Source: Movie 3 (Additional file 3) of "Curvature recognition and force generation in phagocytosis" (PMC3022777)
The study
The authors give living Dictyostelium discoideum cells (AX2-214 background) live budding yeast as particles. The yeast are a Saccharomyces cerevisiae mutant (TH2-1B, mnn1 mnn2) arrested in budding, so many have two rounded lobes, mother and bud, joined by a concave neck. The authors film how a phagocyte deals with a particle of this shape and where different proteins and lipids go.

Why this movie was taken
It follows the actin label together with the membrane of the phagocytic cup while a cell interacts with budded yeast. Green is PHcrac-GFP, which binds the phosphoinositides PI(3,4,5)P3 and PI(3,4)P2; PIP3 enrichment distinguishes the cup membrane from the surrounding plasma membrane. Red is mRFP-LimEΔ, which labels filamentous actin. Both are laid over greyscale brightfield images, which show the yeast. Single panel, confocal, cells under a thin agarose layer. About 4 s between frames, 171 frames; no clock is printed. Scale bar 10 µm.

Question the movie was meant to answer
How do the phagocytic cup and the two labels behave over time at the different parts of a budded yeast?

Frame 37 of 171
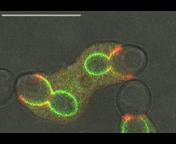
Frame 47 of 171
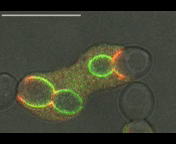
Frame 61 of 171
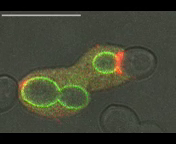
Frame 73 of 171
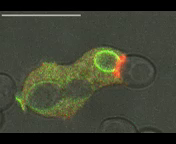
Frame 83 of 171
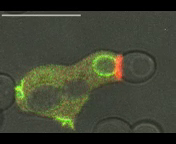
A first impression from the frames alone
A sharp, long-lived PHcrac boundary at the neck of an open cup. Frames: PHcrac outlines the enclosed lobe but scarcely enters the adjoining LimEΔ band, and this edge persists from about frame 57 to 116. Established knowledge: membrane lipids can diffuse micrometres within seconds to tens of seconds, so a minutes-long step in apparently continuous membrane needs maintenance. Inference: dense neck actin or high curvature may act as a diffusion barrier, or PI3-kinase inside and PTEN outside may hold a bistable boundary. The retained PIP3 pool would then be a compartment formed without fission.

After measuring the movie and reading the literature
PIP3 stays behind the actin collar
While an amoeba stalls at the waist of a two-lobed yeast, the signalling lipid PIP3 stays on the swallowed half for about four minutes and is missing under the actin collar, as the paper already shows; nothing in the movies tells whether a physical barrier or local lipid chemistry keeps it there.

The mechanism is untested: neither lipid exchange across the neck, PTEN, PI3-kinase nor openness to the medium was measured. What follows is about where the PIP3 label sits.

A Dictyostelium cell swallowing a budded yeast passes the waist, pulls its cup back and stalls there. During the stall PHcrac outlines the swallowed lobe but not the actin collar. In frames 60-112 collar green was 31.8, cytoplasm 32.1 and lobe 95.7, with the collar near cytoplasm in 53 of 53 frames, for about 3.8 minutes. Across both PHcrac movies, 4 of 4 measured stalls showed the bright lobe and dim collar, in three cells; only two were followed for minutes, and one of the short ones was only partly depleted. A yeast whose cup passed the neck without a long stall showed the opposite, collar green rising to 113.

Several measurements narrow the first reader's account. At frame 37 PHcrac still shares the actin arms, so the start is nearer 57. The 0.9 um edge is partly geometry. The lobe ring falls slowly, from 98 to 82. In 3 of 9 sampled frames the brightest collar pixels exceed cytoplasm.

Is it maintained? Probably while the cup is open. In 2 of 2 particles that closed or were severed, the label faded: over 60-80 s in Movie 3, partly confounded by a shift at frames 66-68, and from 52 to 36 within five frames in Movie 2, with a faint ring later. The stalled lobe kept its label for minutes. Renewal is inference.

What holds the edge is undecided. Actin alone does not exclude PHcrac, since both coexist in moving arms. On re-extension PHcrac enters as the collar loosens, simultaneous within one or two frames, which fits a barrier or a reaction front. The economical view is the normal cup pattern with its rim parked at the neck: PTEN lies outside PIP3 domains in macropinocytic cups, PIP3 and PTEN are bistable, and actin waves border PIP3-rich membrane.

The source paper already reports this. Figure 6b appears to show this cell in separate channels and the text says PIP3 appeared depleted at the neck; Figure 2b and its text give the four-minute arrest. An actin cuff acting as a diffusion barrier in open phagosomes was shown by FRAP in macrophages. What is left is a test in Dictyostelium: FRAP of a neutral inner-leaflet probe across the neck with PTEN imaged alongside.

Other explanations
1. Actin collar or neck curvature as a lateral diffusion barrier (about 20%; may act together with the reaction edge). For: collar and PIP3 step coincide in 4 of 4 stalls; macrophage FRAP precedent (PMC5897098). Against: PHcrac coexists with actin in extending or retracting arms and in the passing cup (band 113); a faint line beyond the neck at frame 116 while band red is still 160. A collar that changes state would fit all of these, so it is not excluded.
2. Lobe sealed or yeast severed during the stall (about 4%). Against: label lost after closure/severing in 2 of 2 particles; PHcrac continuous over both lobes after re-extension. No dye test.
3. Overlay or red masking (about 2%). Against: later red-and-green pixels, passing cup, separate channels in Figure 6b. The stalled band is redder than the control pixels.
4. PHcrac displaced from PIP3 by dense actin or competing proteins (about 4%). Band green equals cytoplasm, so soluble probe enters, but displacement from membrane is untested.

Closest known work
PMC3022777 (opened): the source; same cell, depletion and arrest time; does not quantify or explain the edge.
PMC5897098, Maxson 2018 (opened at passages), nearest for the mechanism: open macrophage phagosomes on Candida hyphae with an actin cuff, PIP3 and PI(3)P inside, PI(4,5)P2 outside, FRAP evidence for an inner-leaflet barrier. Differs in organism, integrin dependence and stability (at least 90 min). It notes enzyme placement could explain the phosphoinositides alone.
PMC2851664, Gerisch 2010 (opened): Dictyostelium actin waves separate PIP3-rich and PIP3-poor membrane, likened to cup rims and bistable systems.
PMC7614961 (opened at passages): PIP3 edge just inside the lip of macropinocytic cups, PTEN outside.
PMC6203803 (opened at passages): PIP3/PTEN bistability.
PMC3199247 (opened at passages): sharp PTEN patterns hard to explain with free diffusion.
PMC8479871 and PMC11079865 (search results only): curvature pins PIP3 waves; a lead.
Left as new: only the untested question whether the Dictyostelium neck collar blocks lateral diffusion, plus the numbers given here.

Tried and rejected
Red masking of green: disfavoured. Bleaching or focus as cause of the band loss: disfavoured, since the ring stays bright and green returns at the same place. Sealed phagosome: disfavoured. Lipid decay length from the 0.9 um edge: abandoned (geometry and blur). Order of PHcrac entry and actin fall: indecisive, simultaneous within 4-8 s. My earlier wording that the Movie 2 ring was almost gone by frame 164 was too strong; it is faint but visible at 164-170. First frame of a check for the lower-right cell (frame 10) gave no band and a poor ring fit and is not counted. Movies 7 and 8 do not report PIP3.

